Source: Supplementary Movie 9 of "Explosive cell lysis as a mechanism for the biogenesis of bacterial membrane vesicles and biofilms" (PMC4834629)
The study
The authors film living biofilms of the bacterium Pseudomonas aeruginosa to learn where membrane vesicles (small membrane-bound spheres found outside cells) and other extracellular material come from.

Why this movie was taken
To follow cell membranes live at super-resolution in an interstitial biofilm, grown between a gellan-gum-solidified nutrient layer and a coverslip. The strain is PAK, a common laboratory strain; no drug treatment is mentioned for this movie. The medium contains FM1-43FX, a lipophilic membrane stain, shown in white; cell interiors are unstained and appear dark. Single panel, imaged by fast 3D structured illumination microscopy (DeltaVision OMX Blaze). Each image takes about 1 s to acquire, so objects moving within that time may not be resolved cleanly. 29 frames; the printed clock (bottom right, seconds and milliseconds) runs from 0 to 37.014 s, about 1.3 s per frame. The coloured bar above it is part of the time label. Scale bar 0.5 µm (bottom left).

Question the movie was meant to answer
Do the cells and the membrane signal in and around them change during the recording, and if so where, when and in what way?

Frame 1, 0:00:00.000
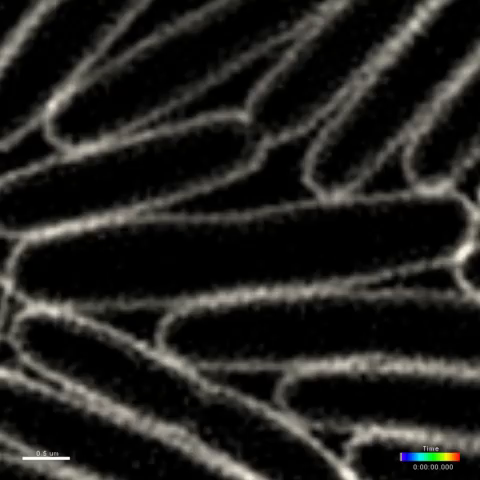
These are living *Pseudomonas aeruginosa* rods packed into a thin biofilm between gellan medium and glass, where probably growth and type IV pili-driven twitching spread cells as aligned rafts. Each cell has a Gram-negative envelope: an inner membrane, a thin peptidoglycan wall that holds the rod shape against turgor, and an outer membrane that, in *E. coli*, shares that load (PMC10469335). FM1-43FX fluoresces when it inserts into lipid, so it reports envelope and any shed membrane, though the two membranes of one cell are not separated here. Vesicles could arise by outer membrane blebbing from living cells, or from membrane fragments that reseal after a cell breaks; filming at about a second per image could tell a gradual source from an abrupt one.

At the start, the cells appear intact and turgid. The central rod, roughly 0.9 µm wide and nearly 5 µm long, keeps straight flanks, rounded poles and a continuous outline, and its neighbours are similar. Their interiors exclude the stain, as expected if membranes are confined to the envelope. Signal is strongest where neighbours press side by side, probably because two envelopes add together. The wedge-shaped spaces between poles are dark, with no distinct vesicles or membrane debris, giving a clean baseline. No cell is rounded. Just above the central rod, two rods meet end to end at a narrow neck, possibly daughters late in division.

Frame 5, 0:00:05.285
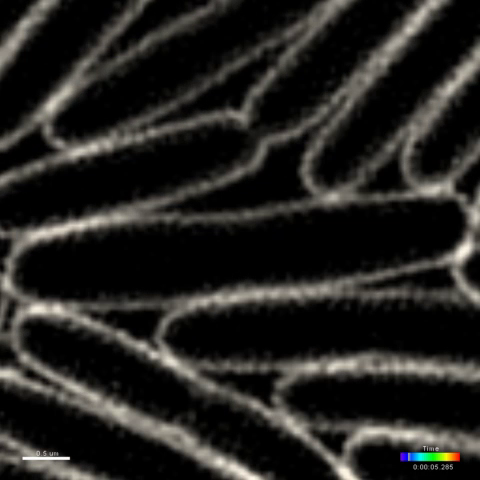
The biofilm holds steady over these five seconds: the envelopes stay sealed and turgor keeps the rods stretched against their walls. The central rod keeps its length, width and smooth flanks, its interior still excludes FM1-43FX, and its neighbours hold their contacts, with no sustained gliding. The spaces between poles remain free of distinct vesicles, so any shedding here is too slow, too small or too faint to detect. Small changes in stain along the envelopes come and go between images and do not indicate membrane being added or lost.

At the narrow neck above the central rod, the outer outlines of the two rods run into each other and the membrane across the junction is very faint. They are possibly daughters late in division, still sharing an envelope, although two poles pressed together obliquely could look similar. The neck does not measurably narrow or shift, as expected, since septation typically takes minutes.

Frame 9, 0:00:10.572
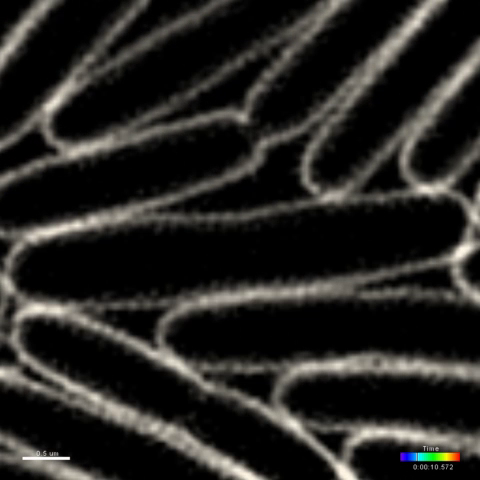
The biofilm remains in its steady state through about 10.6 s: the cells keep their turgor and the central rod holds its length, width and smooth flanks. FM1-43FX still does not fill any interior, so no envelope has visibly broken. The narrow junction above the central rod neither closes nor separates, so it still cannot be told apart as late division or two touching poles. Neighbours stay in contact without gliding, and the wedges between poles gain no distinct vesicles.

Two small features deserve caution. Where two rods press together below and to the right of the central rod, the shared envelope seam keeps a slight outward bump whose tiny dark centre has come and gone since the first seconds; it could be a gap between the envelopes or a trapped vesicle, near the resolution limit. In the oblique rod below the central rod's left pole, faint stain extends inward from both flanks at the same place, about 2 µm from that rod's pole, and has done so since the start; it looks stronger at 7.9 s, when the whole image is brighter. This paired patch could be an early division constriction or a slight bend in the rod, and it does not advance. Ten quiet seconds mean any gradual blebbing is below detection here.

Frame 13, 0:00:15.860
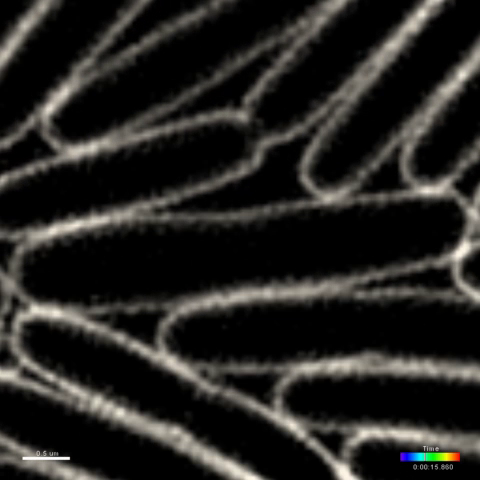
The central rod makes the first movement that stands out from the flicker: its left pole draws back by roughly 0.1 µm or less, about 2% of cell length. The pole stays in place until about 14.5 s and is displaced only in the 15.9 s image, while the adjacent oblique rod's pole and the central rod's right pole hold position, so stage drift is unlikely. The retreating envelope stains more faintly and parts from the neighbour beyond that pole, whose own envelope now shows as a separate line.

The cell may be losing some turgor, letting its elastic wall shorten, or a pilus pull or push from neighbours may have nudged it. One image cannot decide, but near-constant width, smooth flanks and a dark interior show no visible breach or rounding.

Elsewhere the biofilm is steady: the narrow junction persists and no vesicles appear between cells. The dark dot in the lower seam fades and is faintly back at 15.9 s, so it still cannot separate a gap between envelopes from a trapped vesicle.

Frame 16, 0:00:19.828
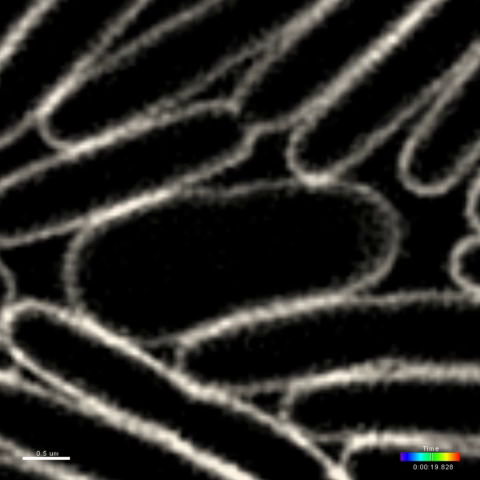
The central cell is losing its rod shape while its envelope stays closed, which suggests that its peptidoglycan no longer bears the load. The left pole leads, withdrawing about 0.3 µm by 17.2 s; the right pole moves about 0.1 µm by then and catches up by 18.5 s, and the flanks bulge. Length falls from roughly 4.9 to 3.5 µm while width rises from about 0.9 to 1.35 µm, mostly after 17.2 s. A weakened wall would let turgor drive the cell toward a sphere, probably through water entry and membrane redistribution. Turgor loss or a pilus pull now looks unlikely, since neither predicts this swelling; the earlier pole retreat was probably the onset.

The neighbours remain rods, arguing against a medium-wide osmotic shock. A peptidoglycan hydrolase acting inside this one cell is a plausible but unseen cause: in *P. aeruginosa* biofilms, the phage-related endolysin Lys drives a rapid rod-to-round change in a subset of cells (PMC8131026). The swelling cell displaces the rods above and below and indents the lower one near its pole, while dark gaps open beyond its own poles. The blurred right pole may reflect movement during acquisition. Its interior remains unstained, with no rupture or vesicles visible yet.

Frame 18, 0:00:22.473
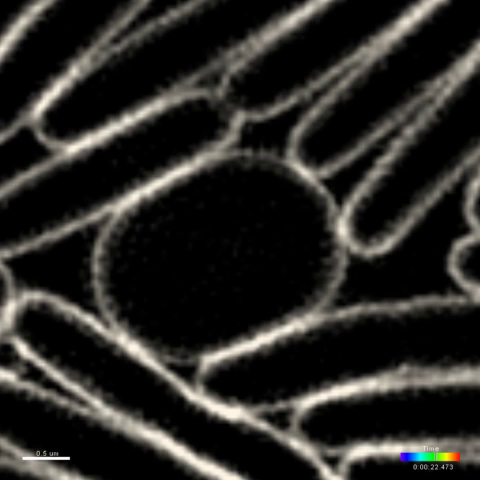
The central cell has nearly completed its change from rod to rounded body, behaving more like a turgid, closed sac than a walled rod. From about 3.5 × 1.35 µm it becomes about 2.6 × 2.0 µm, with both poles still drawing inward, slightly less per image. The area of its outline has stayed nearly constant, so added volume must come from greater depth, which this view cannot show. If it were as deep as wide, its volume would roughly double but its surface would exceed that of the original rod by some 10–20%, more than bilayers usually stretch; probably it is somewhat flattened, or draws on slack membrane. Either way, the rounding fits water entering as wall restraint fails, with existing membrane redistributed. The envelope is still closed, and interior grain near noise level gives no sign of breach or vesicles.

The expanding cell pushes the lower rod's pole aside, and its sides flatten against neighbours. A rod beyond the retreating right pole slides about 0.9 µm along its axis and now touches the rounded envelope. It may be released from packing pressure or pulled by pili. All neighbours remain rods, strengthening the case for a cell-intrinsic trigger.

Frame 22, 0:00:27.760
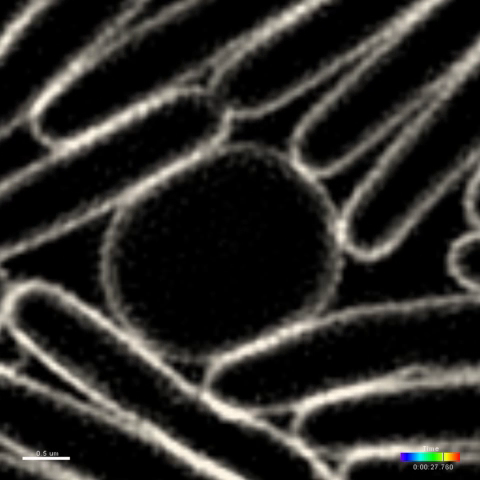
The central cell has almost stopped changing shape, settling into a nearly round, closed body as its membranes approach a shape that leaves little spare area for further swelling. Over 5.3 s its left pole creeps inward by only about 0.1 µm while its upper side bulges a similar amount, giving roughly 2.5 × 2.1 µm. If water is still entering, tension should now fall on the membranes: lipid bilayers generally tolerate only a few percent of area stretch, so the cell is probably fragile, although its interior still excludes FM1-43FX and nothing visibly leaks.

Its free left envelope broadens from about 0.15 to 0.20 µm and looks faintly double in the latest image, while a neighbouring rod's free flank stays near 0.1 µm. That could mean the inner and outer membranes are separating, but slight movement or tilt could look the same.

The rods remain intact and adjust by only about 0.1 µm; the lower rod's pole stays squeezed to an angular shape between the rounded cell and the oblique rod. In the seam beneath that displaced rod, the earlier bump has opened into a lens with a clear dark centre, as if the bent rods were prised slightly apart. No vesicles appear, so rounding alone has produced no detectable shedding so far.

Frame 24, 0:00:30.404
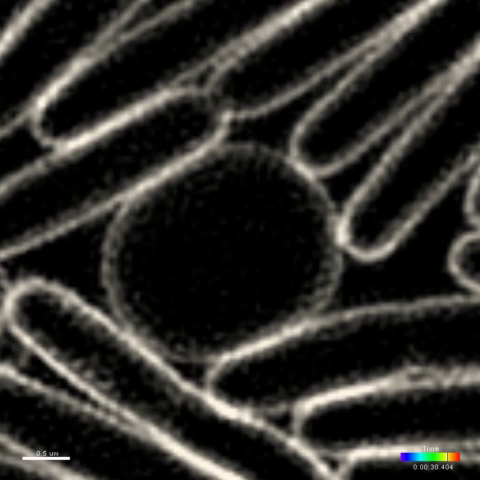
The rounded cell is holding as a closed sac: over these 2.6 s it stays near 2.5 × 2.1 µm, and its sides keep the same contacts with neighbouring rods. Either water entry has slowed as the membranes tighten, or the neighbours now brace the cell against further swelling; shape alone cannot tell these apart. No gap opens in the envelope and no vesicles appear, so the membranes are surviving without a rod-shaping wall for at least several seconds.

The free left envelope stays broad and at times faintly double, which makes brief motion a weaker explanation. Separation of inner and outer membranes remains possible, but a curved surface passing obliquely through the focal plane could look similar, and an intact rod's envelope also looks slightly broader in these images. Faint speckles inside this cell shift between images and are as strong inside intact rods below, so they are not internal membranes.

The rods are otherwise steady. The lens in the lower seam stays open while the lower rod is held displaced, which favours a pocket between two envelopes over a trapped vesicle.

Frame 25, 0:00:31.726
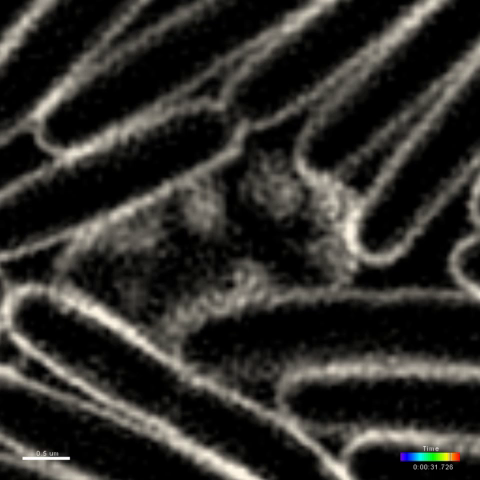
The rounded cell explodes: its envelope fails and breaks into pieces within a single 1.3 s interval, after roughly 15 s of deformation. Its membranes probably exceeded the stretch they could bear once the wall no longer restrained turgor, and released pressure then drove out cytoplasm, presumably with proteins and DNA that FM1-43FX does not show. The closed outline is replaced by scattered stained clumps and curled patches, some against neighbouring envelopes and some within the former cell area. A faint curved sheet lies about 0.4 µm beyond the old left edge, so membrane was thrown outward. Stain in and around the former cell roughly doubles at once, probably because membrane from the cell's top and bottom enters the imaged section and FM1-43FX reaches inner surfaces.

The surrounding rods survive. The lower rod's pole springs about 0.5 µm into the vacated space and the rod beneath it about 0.3 µm, closing the lens between them, so that lens was probably a pocket prised open by the swelling. The paired rods above move back about 0.2 µm. Such shifts are expected when a pressurised neighbour vanishes or pushes fluid past them. The lower rod's underside is hazy, probably from motion or intruding debris.

Membrane release here is abrupt, from lysis rather than visible blebbing. The curls may be fragments starting to reseal, but motion during acquisition blurs them, and discrete vesicles are not yet clear.

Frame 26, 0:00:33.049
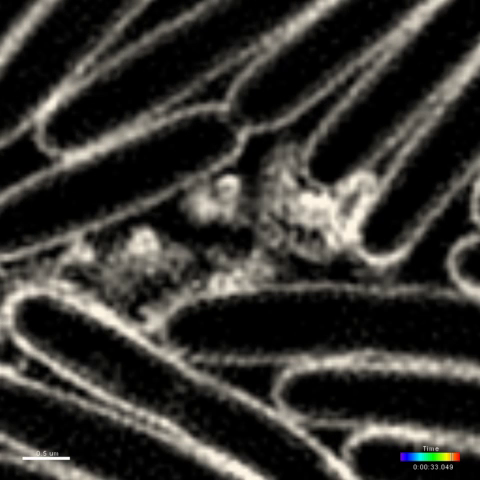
The burst cell's membranes are collapsing from hazy, moving sheets into compact pieces, and some now look closed. Exposed bilayer edges are energetically costly, so fragments tend to curl and seal. Ring-like profiles with darker centres fit this: one about 0.2 µm across beside the upper rod, and an elongated one, roughly 0.5 µm long, wedged between the two rod poles at the cell's former right end. A single optical section cannot show whether they are sealed vesicles, folded sheets or overlapping fragments.

Several clumps stain more strongly than a second ago, although the stain summed over the whole site rises only by about a fifth. Most of the brightening therefore probably comes from membrane becoming stacked and slower-moving, and less from FM1-43FX reaching surfaces once hidden inside the cell.

The faint sheet thrown out on the left has given way to smaller clumps. The lower rod's pole advances roughly 0.2 µm more into the vacated space; its underside is sharp again, favouring motion over debris as the earlier haze. The neighbouring rods' interiors stay dark, so the lysis has not spread.

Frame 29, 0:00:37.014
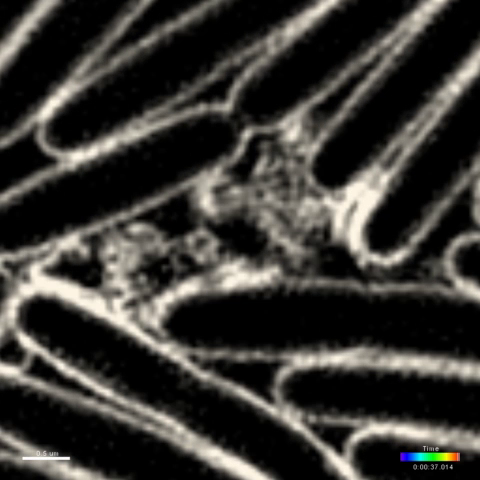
The burst cell's membranes are settling into small, curled or closed bodies and patches on the neighbours, as expected if broken bilayers reseal. Ring profiles with dark centres are clearer, including one about 0.3 µm across, standing free in the vacated space at 37.0 s. They are vesicle-like, but tracking any one between images is uncertain. The ring beside the upper rod widens to about 0.5 µm at 34.4 s, then becomes an open-looking crescent, so not every ring is a stably sealed vesicle. The elongated profile between the right-hand poles likewise narrows to a slit, favouring flattened or layered sheets.

Much membrane collects against the lower rod's pole and the oblique rod's upper flank, where FM1-43FX is now strong. The stain summed over the site stays level, so membrane is being rearranged rather than added; the bright patches probably reflect adhering, stacked fragments, and fusion is not shown. The lower rod has nearly stopped advancing, suggesting that the pressure released by lysis has dissipated. All visible neighbours remain dark inside and rod-shaped, so the detectable membrane release here comes from one cell's explosion.

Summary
The envelope of *Pseudomonas aeruginosa* holds turgor mainly because a peptidoglycan wall supports its thin membranes. From 0 to about 14.5 s the biofilm is steady: FM1-43FX marks intact envelopes, interiors exclude it, and no vesicles are seen between cells. At 15.9 s one pole of the central rod retracts slightly. From about 17 s its poles draw in and its flanks bulge, turning a rod of about 4.9 × 0.9 µm into a closed body of 2.6 × 2.0 µm by 22.5 s and 2.5 × 2.1 µm by 27.8 s. Wall failure with water entry is the likely explanation, probably from a peptidoglycan hydrolase inside that cell, but the enzyme is not seen; in this species the endolysin Lys drives such events (PMC8131026). The rounded cell lasts until 30.4 s and has burst by 31.7 s, presumably when its membranes could stretch no further. From 33.0 to 37.0 s the fragments curl into ring-like and clumped bodies, and much membrane gathers on neighbouring cells while the summed stain stays level. The neighbours are displaced but remain rods with unstained interiors.

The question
Yes, and the movie answers clearly where, when and how. One central cell changes: it begins at 15.9 s, rounds mainly from 17.2 to 22.5 s, and explodes between 30.4 and 31.7 s. Membrane signal around it then goes from none detectable to scattered fragments (31.7 s) and vesicle-like rings (33.0–37.0 s). Neighbouring cells only move or acquire adhering membrane.

The wider question of vesicle origin is partly answered. Explosive lysis clearly releases membrane, and no blebbing from intact cells is detectable. In another lysing cell filmed in the same study, sheets become crescents and then ring profiles within about 4 s of bursting, which supports curling and resealing. However, this movie holds one event, sealing of the rings is not proven, slow or small blebbing could be missed, and the trigger is invisible.

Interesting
1. The rounded cell may be flattened. Its outline area stays near that of the rod (about 4.5 against 4.2 µm²), and a body as deep as it is wide would need roughly 15–30% more surface than the original rod, more than bilayers usually stretch. A depth of about 1.2–1.5 µm would conserve surface while still raising volume about 1.5-fold. Moderate confidence; fast 3D stacks with a cytoplasmic volume marker would test it.

2. The two rods joined at the narrow neck are pushed aside together by about 0.5 µm during swelling and come back only about halfway after the burst, mostly by 31.7 s, without separating. This strengthens the reading of late-dividing daughters, though packing could also hold them. Moderate confidence; labelled FtsZ and longer imaging would test it.

3. The lower rod's pole is displaced by about 0.7 µm and squeezed, then returns to within about 0.1 µm of its starting position, mostly within one image of lysis. A small lens in the seam beneath it opens while the rod is held displaced and closes at the burst. The packed biofilm therefore probably stores elastic stress that one explosion releases. The displacement is clear, but the elastic explanation is less certain, since outflow could also move cells. Laser lysis of single cells at different packing densities, with tracer beads and a pilus mutant, could separate these causes.

